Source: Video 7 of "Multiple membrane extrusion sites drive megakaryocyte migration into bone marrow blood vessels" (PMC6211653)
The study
The authors use intravital light microscopy, correlative electron microscopy and electron tomography in mice to study how megakaryocytes, the parent cells of platelets, send material from the bone marrow into its blood vessels (sinusoids).

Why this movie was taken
It is part of measuring the shape of protruding megakaryocytes over time. Confocal z-stacks were taken at intervals through the skull (calvarium) bone marrow of living, anaesthetised mice carrying vWF-tdTomato marrow, which labels the megakaryocyte lineage. Mice were platelet-depleted with anti-GPIbα antibody 4 days earlier to make protrusion events more frequent. The movie shows one cell as a computed 3D surface model (Imaris), not raw fluorescence; red is the model surface. According to the matching figure, the protrusion is on the left and the sinusoid is not shown; no other cells or vessels are displayed. Single panel; the printed clock runs from 0 to about 30 min. Scale bar 20 µm.

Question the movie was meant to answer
Do the length of the protrusion and the total surface area of the cell change over the recording, and are the two related?

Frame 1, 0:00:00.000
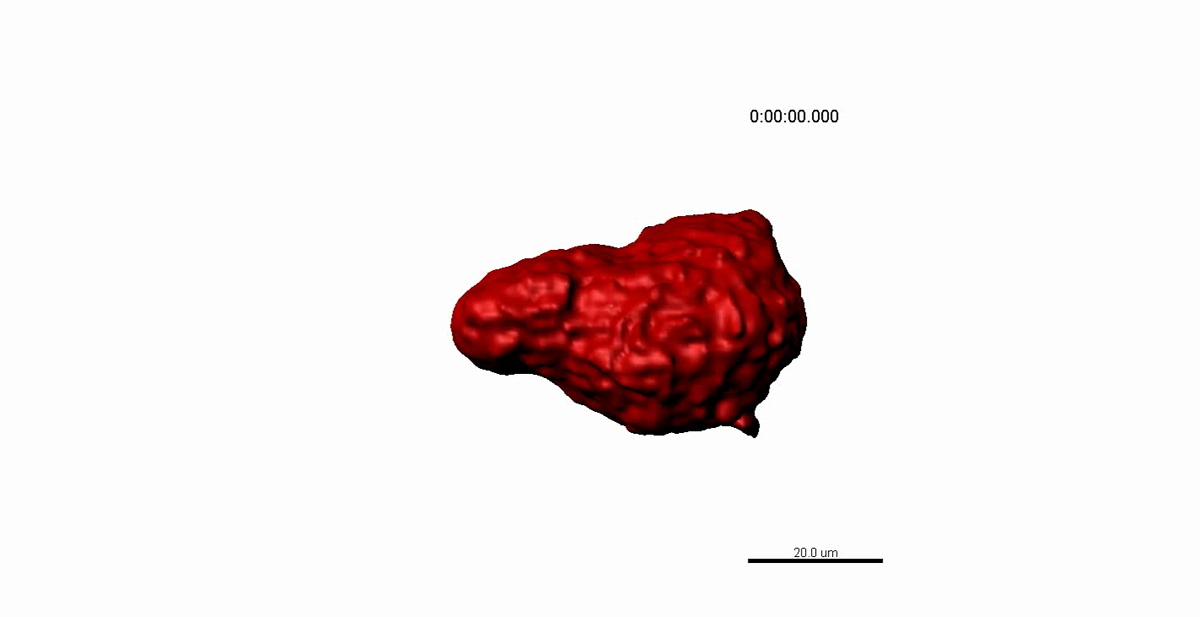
This megakaryocyte is already polarised when the recording starts, with a bulky cell body tapering into one broad, blunt protrusion, probably part of its delivery of material toward a sinusoid; when that began is not shown. Megakaryocytes are giant polyploid marrow cells; mature ones sit close to sinusoids and extend cytoplasm through the endothelium, where blood shear helps shed platelets (PMC5481742). They hold a large internal membrane reserve, the demarcation membrane system; microtubules and actomyosin are known to help shape the extensions. Depleting platelets four days earlier raised demand, so such events should be more frequent here.

The cell spans roughly 53 µm from protrusion tip to rear, and its body is about 33 µm across. The protrusion is some 15–20 µm wide, far thicker than the slender, beaded proplatelets described in culture, and has no obvious constriction that would suggest imminent release. Because the sinusoid is not shown, how much of it is already intravascular cannot be judged, and the model's fine bumps may partly come from surface fitting.

The test is whether lengthening brings extra surface area, as expected if internal membrane is fed outward, or whether the cell merely redistributes the surface it has.

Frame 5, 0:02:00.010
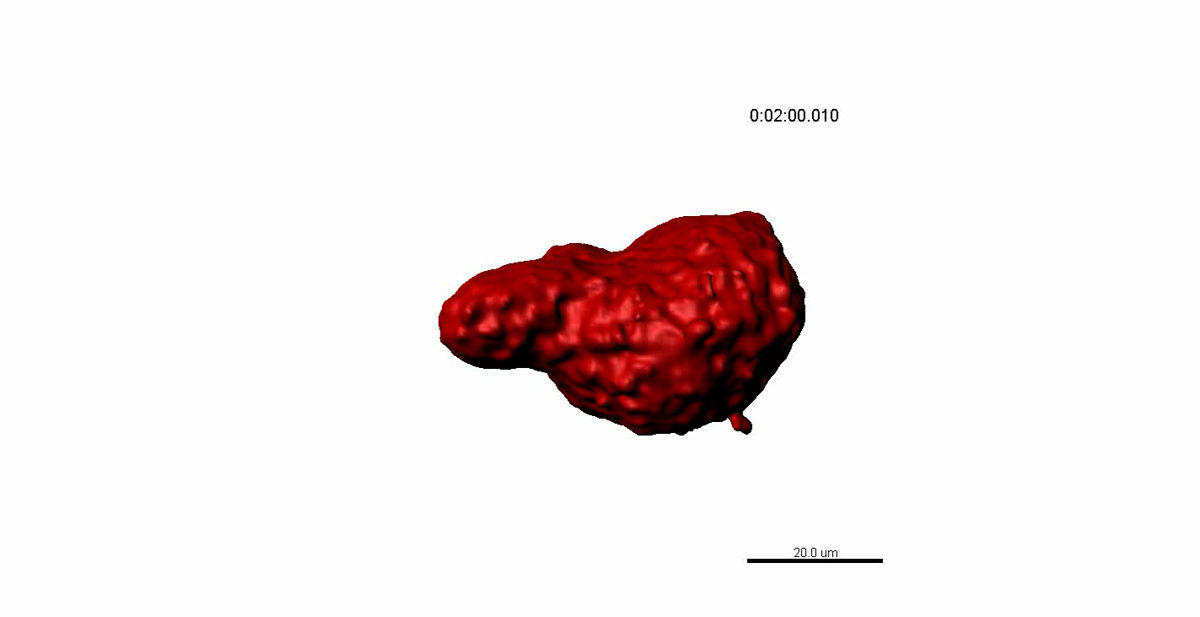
The megakaryocyte appears to be pushing its protrusion outward: the tip sits about 2 µm farther out while the rear of the cell stays put, so this is extension rather than the whole cell drifting. The implied rate, roughly 1 µm/min, rests on a single step and could include some surface-fitting error.

The protrusion is also set off more sharply from the cell body. On its lower side the smooth taper has become a distinct shoulder, where the body bulges toward the protrusion's base, while the protrusion itself remains about 15 µm thick. Cytoplasm has probably shifted forward within the body, perhaps under actomyosin tension or against a narrow opening in the sinusoid wall, though neither is visible here. The shoulder is not a pinch that would suggest release.

The small knob at the rear persists on a slimmer stalk. Such a modest lengthening could be met by reshaping existing surface, so it does not yet indicate that internal membrane is being added.

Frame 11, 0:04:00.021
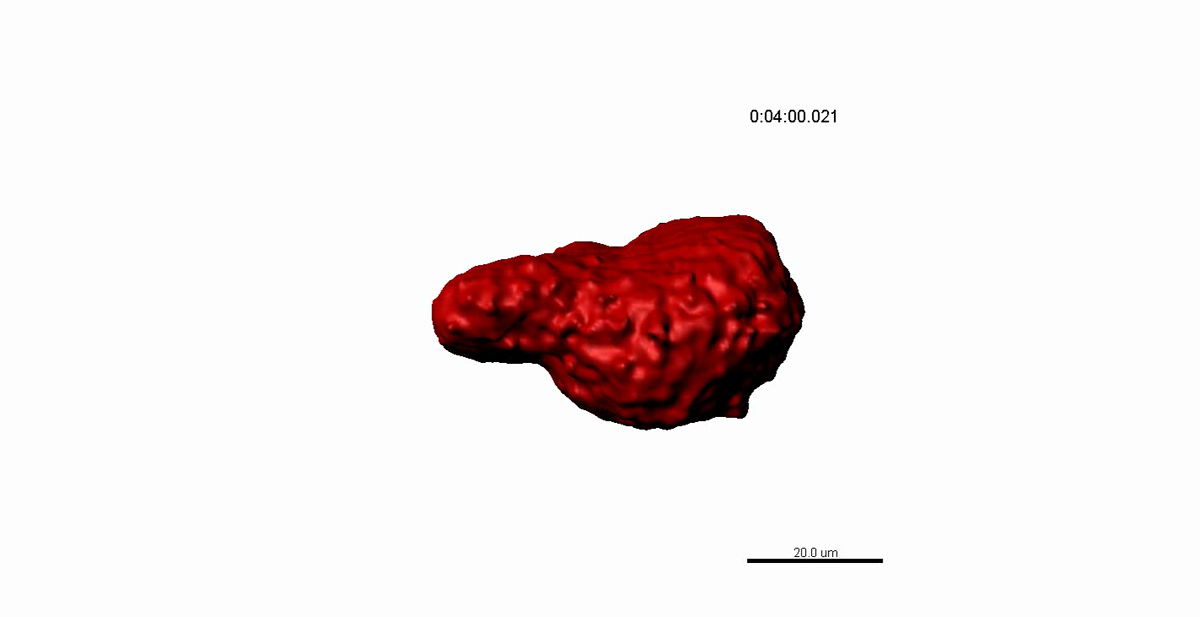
The megakaryocyte is probably still extending its protrusion, but slowly: the tip gains about 1 µm while the rear of the body stays within a fraction of a micrometre. That is about half the previous step and close to surface-fitting error, so only the two steps together, about 3 µm in four minutes, suggest steady outward growth.

The protrusion keeps its thickness and blunt tip, and the shoulder at its base persists without tightening, so nothing points to release. The body looks about 1–2 µm shallower, which would fit cytoplasm moving forward into the protrusion, but a slight rotation or change in the fitted surface could look the same.

The rear knob has lost its thin stalk and is now a broad-based corner. The cell may have partly drawn it in, but a feature this small is sensitive to the surface threshold, so the earlier slimming of its stalk deserves little weight. Redistribution of existing surface remains sufficient; membrane addition is untested.

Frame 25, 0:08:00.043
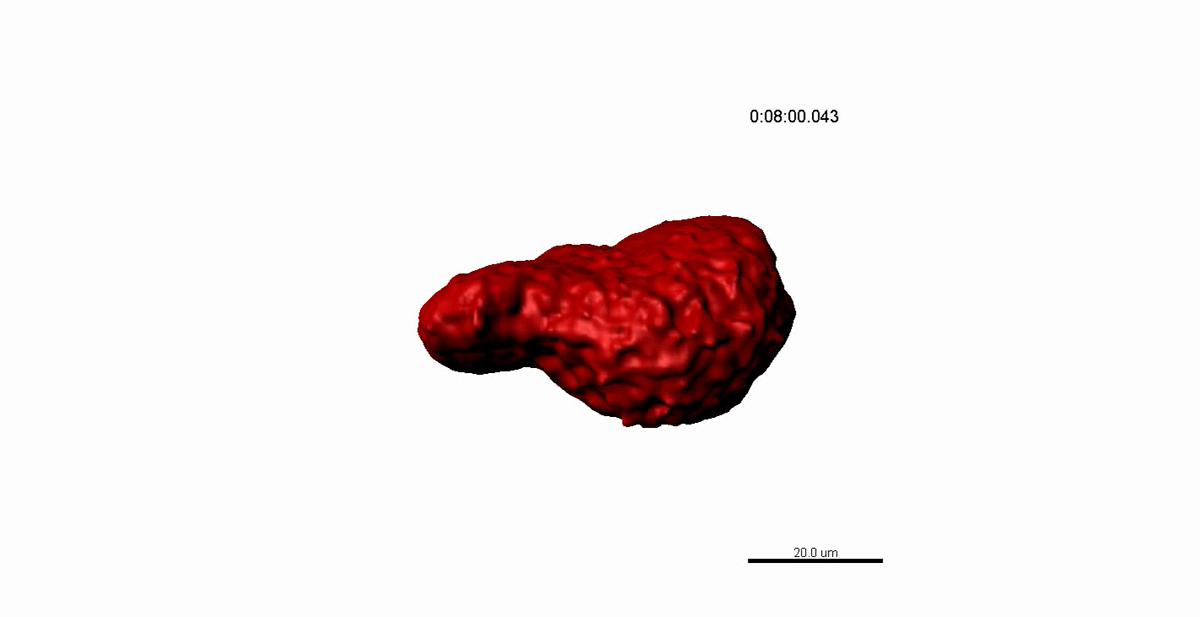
The megakaryocyte advances its protrusion unevenly: the tip stalls or slips back slightly until about 6 minutes, then moves roughly 2.5 µm outward by 8 minutes. This corrects my earlier suggestion of steady growth. The rear margin has also moved about 1.5 µm toward the protrusion, so overall length rises by less than 1 µm. Much of the tip's gain could therefore come from the body following or contracting behind it, or from a small shift of the whole cell.

The protrusion now bends near its end, its tip angled toward the side of the shoulder. It could be following the vessel wall or being deflected by flow, but with the sinusoid hidden both are guesses. A groove behind the tip does not narrow the roughly 15 µm outline, so there is no sign of release.

The rear knob shrinks stepwise and disappears, consistent with retraction, though thresholding could erase so small a feature. Body depth is unchanged, so the earlier apparent thinning has not continued. Redistribution of existing surface still suffices.

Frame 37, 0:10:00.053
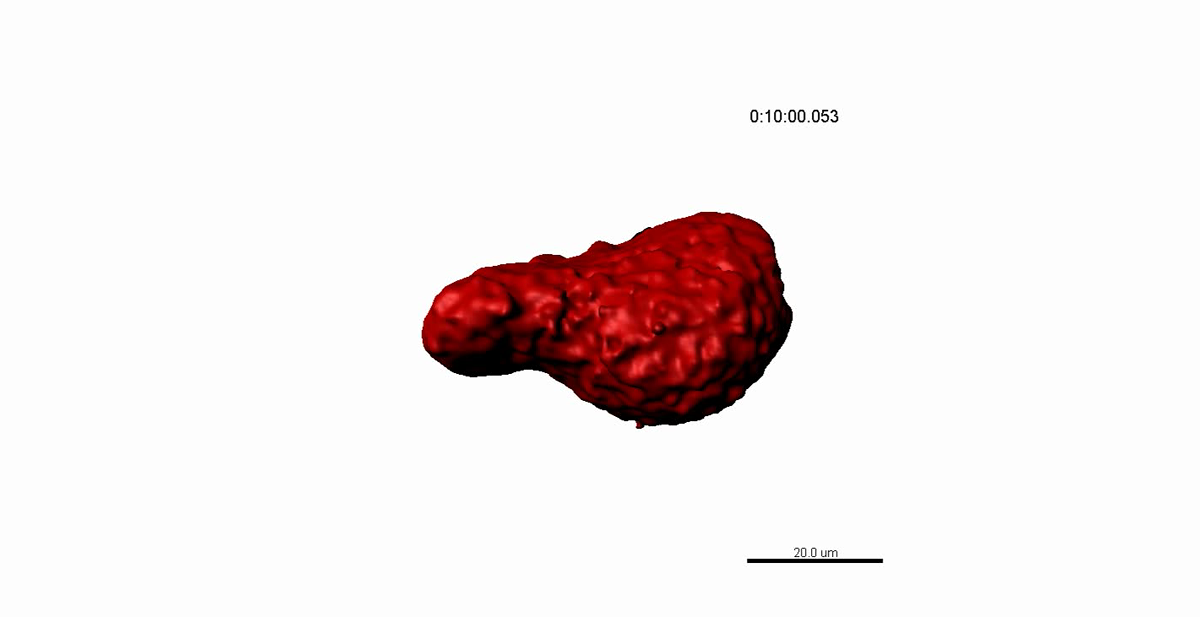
The megakaryocyte pauses, and its protrusion slips back slightly: the tip withdraws a little under 1 µm and the rear margin moves in by about half a micrometre, so the cell shortens from about 56 to 55 µm. Each shift is near the fitting error, but together they cancel the length gained in the previous interval. The tip's jump at 8 minutes was therefore probably a fluctuation rather than the start of sustained extension.

The clearer change is where the body meets the protrusion. The hump on the side opposite the shoulder sinks by 1–2 µm, leaving small bumps, while the end of the protrusion looks rounder and slightly fuller. Some cytoplasm may have passed from the base into the tip, perhaps under actomyosin tension, but a lower local signal could also shrink the fitted surface there. The neck remains about 16 µm thick, arguing against release. The fresh pits and specks are probably fitting noise, and would inflate any measured surface area without membrane being added.

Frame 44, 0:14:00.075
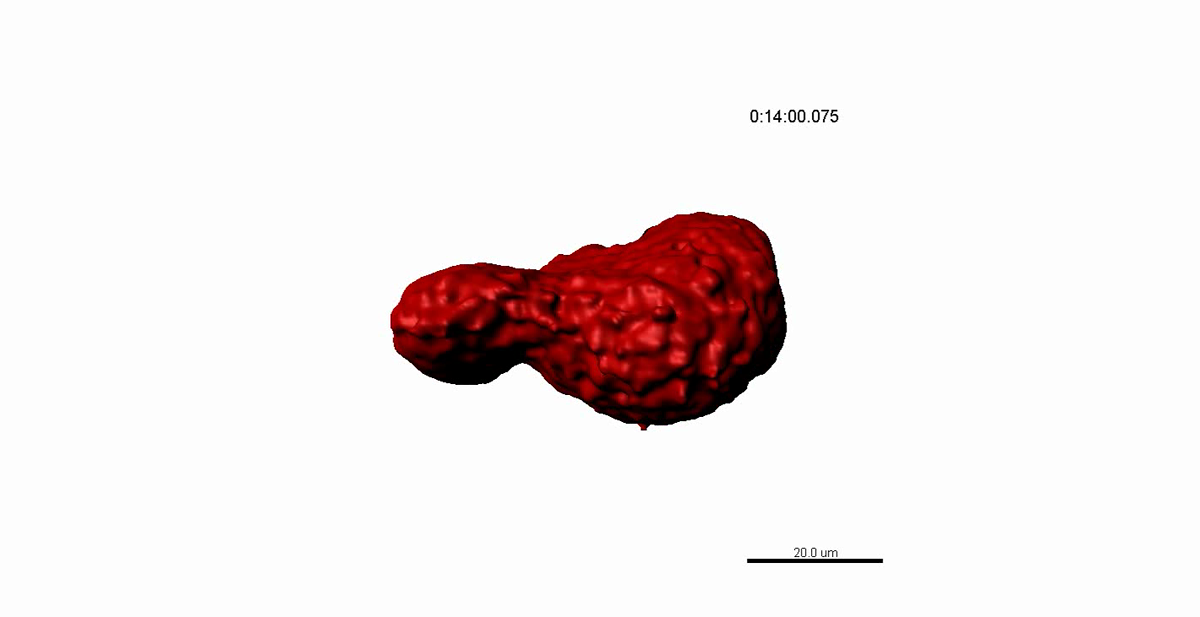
The megakaryocyte resumes pushing its protrusion outward, this time beyond the earlier fluctuations: the tip gains about 1.5 µm by 12 minutes and 3 µm more by 14. The rear moves in less than 1 µm, so the cell lengthens by nearly 4 µm to about 59 µm. The 8-minute advance may therefore have been an early surge of real, intermittent growth, rather than only a fluctuation.

The protrusion also becomes bulb-and-neck shaped. Its end swells to roughly 18 µm while its base narrows progressively from about 16 to 14 µm, suggesting that cytoplasm is being pushed through the neck. Actomyosin squeezing at the base or confinement by an endothelial opening could produce this shape, but neither is shown. The neck is still broad, so release does not look imminent.

The body sinks slightly beside the base, opposite the shoulder, but keeps its overall depth. Transfer of cytoplasm fits, yet a longer, fuller protrusion probably needs more surface too; added internal membrane is now plausible, not demonstrated.

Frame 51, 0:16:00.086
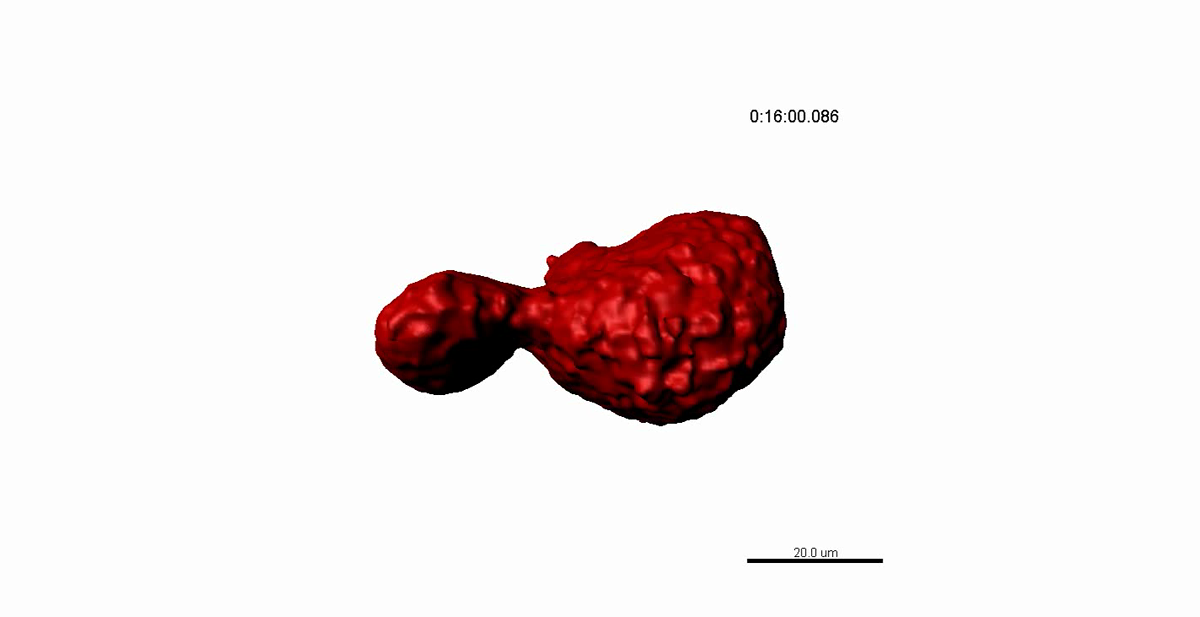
The megakaryocyte keeps pushing out its protrusion while the neck tightens abruptly: the tip advances just over 2 µm with the rear stationary, bringing the cell to about 61 µm long, and the neck thins from roughly 14 to 9 µm. This is faster than the earlier narrowing and well beyond fitting error. Both sides of the neck draw inward, leaving a steep ledge on the body opposite the shoulder.

The narrowest point stays almost fixed relative to the body as the bulb, still about 18 µm wide, moves away. That fits either cytoplasm passing through a fixed endothelial opening or local actomyosin contraction. Pull from blood flow could also stretch the neck, but vessel and flow are unseen.

The body keeps its depth and the bulb remains broadly connected, so this is constriction without release, though separation now seems less remote. Neck thinning may supply some surface for the lengthening, so greater length alone does not establish membrane addition.

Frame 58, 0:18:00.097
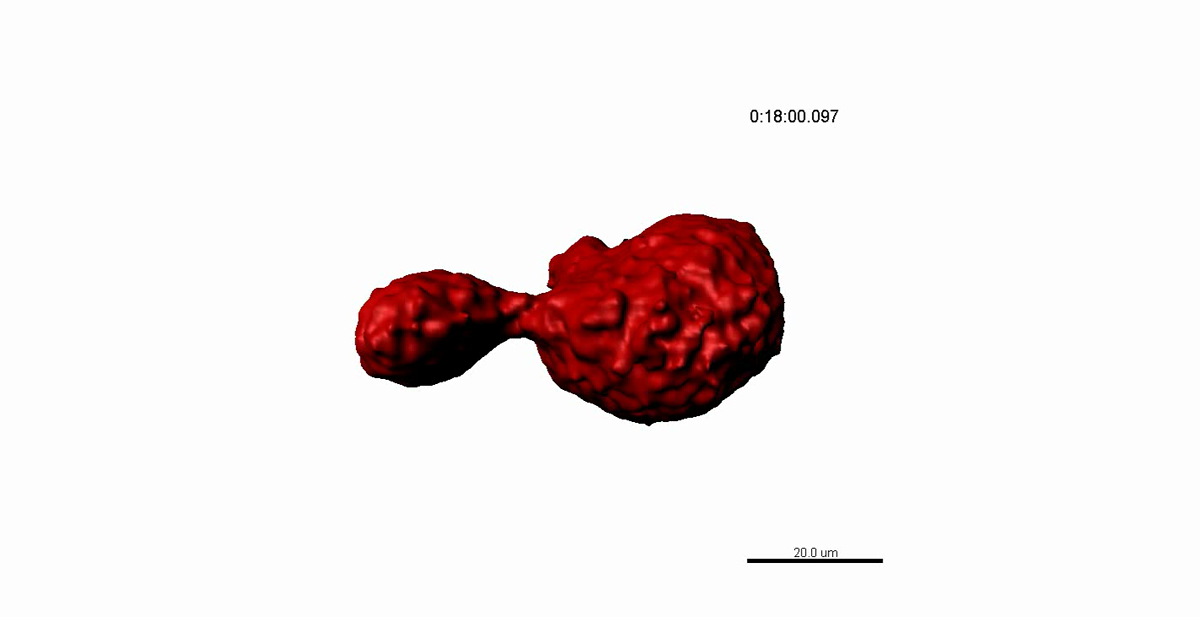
The megakaryocyte sustains its extension: the tip advances almost 3 µm, close to the pace since 12 minutes, while the rear stays put, bringing the cell to about 64 µm. Its neck thins from roughly 9 to 6 µm, so constriction continues, though more slowly than in the previous step.

The narrowest point again holds its place against the body, which bulges more steeply around it. This fits a fixed opening or a local actomyosin ring, but the bulb also becomes longer and more teardrop-shaped, narrowing by about 1 µm. That shape suggests the protrusion is being stretched as well as filled, perhaps by blood flow, which is unseen. The lobe beside the neck stands out more, possibly cytoplasm held back at the barrier.

The neck remains continuous, so nothing has been released. The body keeps its depth of about 31 µm, giving no clear sign of emptying in this view. Stretching could create surface by unfolding existing membrane or drawing on the internal reserve; the outline cannot tell which.

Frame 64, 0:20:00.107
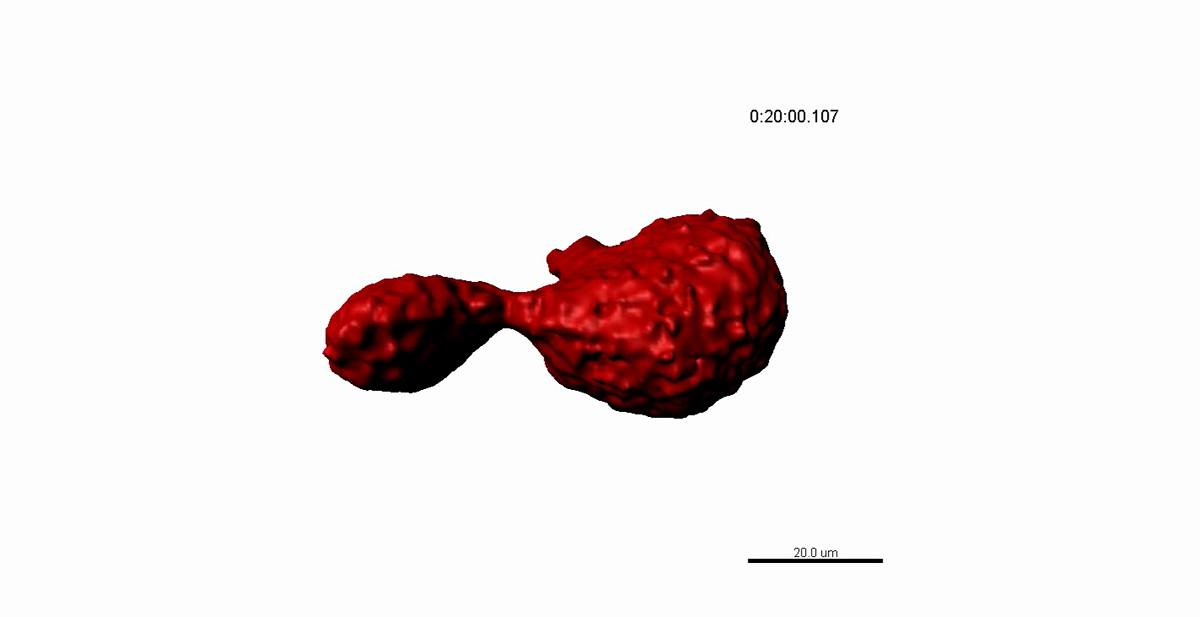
The megakaryocyte extends faster again: its tip advances nearly 5 µm (about 2.4 µm/min) while the rear shifts only about 0.5 µm, bringing the cell to about 69 µm. Neck thinning slows further, from roughly 6 to 5 µm.

The narrowest point also moves 2–3 µm away from the body, and the steep face below it relaxes into a cone running into the neck. This weakens my earlier idea of a fixed opening pinching the cell. Traction on the protrusion, perhaps from unseen blood flow, or cytoplasm moving forward behind a mobile constriction would fit better, though a flexible endothelial barrier could shift too.

The bulb lengthens by about 2–3 µm yet stays about 17 µm wide, so it is probably still filling as well as being pulled. With body depth nearly unchanged, this is the strongest hint yet of added surface, possibly from the internal reserve, but the hidden third dimension could offset it. The neck remains continuous; nothing has been released.

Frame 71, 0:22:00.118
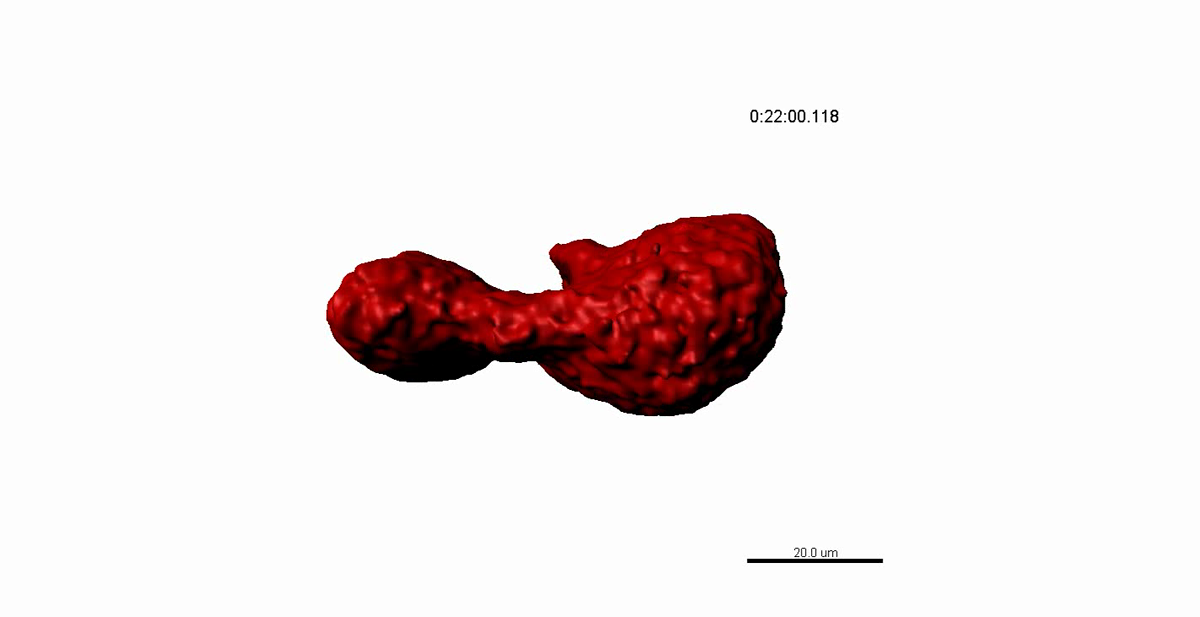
The megakaryocyte stops lengthening and its neck reopens: the neck widens from about 5 to 10 µm while overall length stays near 68–69 µm, with tip and rear each moving in by only about half a micrometre. The constriction is therefore reversible, so my earlier remark that separation seemed less remote now looks premature. Cytoplasm has probably entered the neck, either pushed from the body or flowing back from the bulb as tension eased. A flattened neck turning its broad side into view could also look wider.

The protrusion's end swings about 5 µm sideways, toward the side of the lobe beside the neck, and becomes rounder, at about 19 µm wide. Such swinging suggests a free, flexible end, perhaps moved by unseen blood flow, and makes some rotation plausible. If the widening is real, a fixed tight opening is less likely. A thicker neck and bulb raise the visible outline area by about 4% at unchanged length, which hints at more surface, but the body is about 1 µm shallower and the third dimension is hidden.

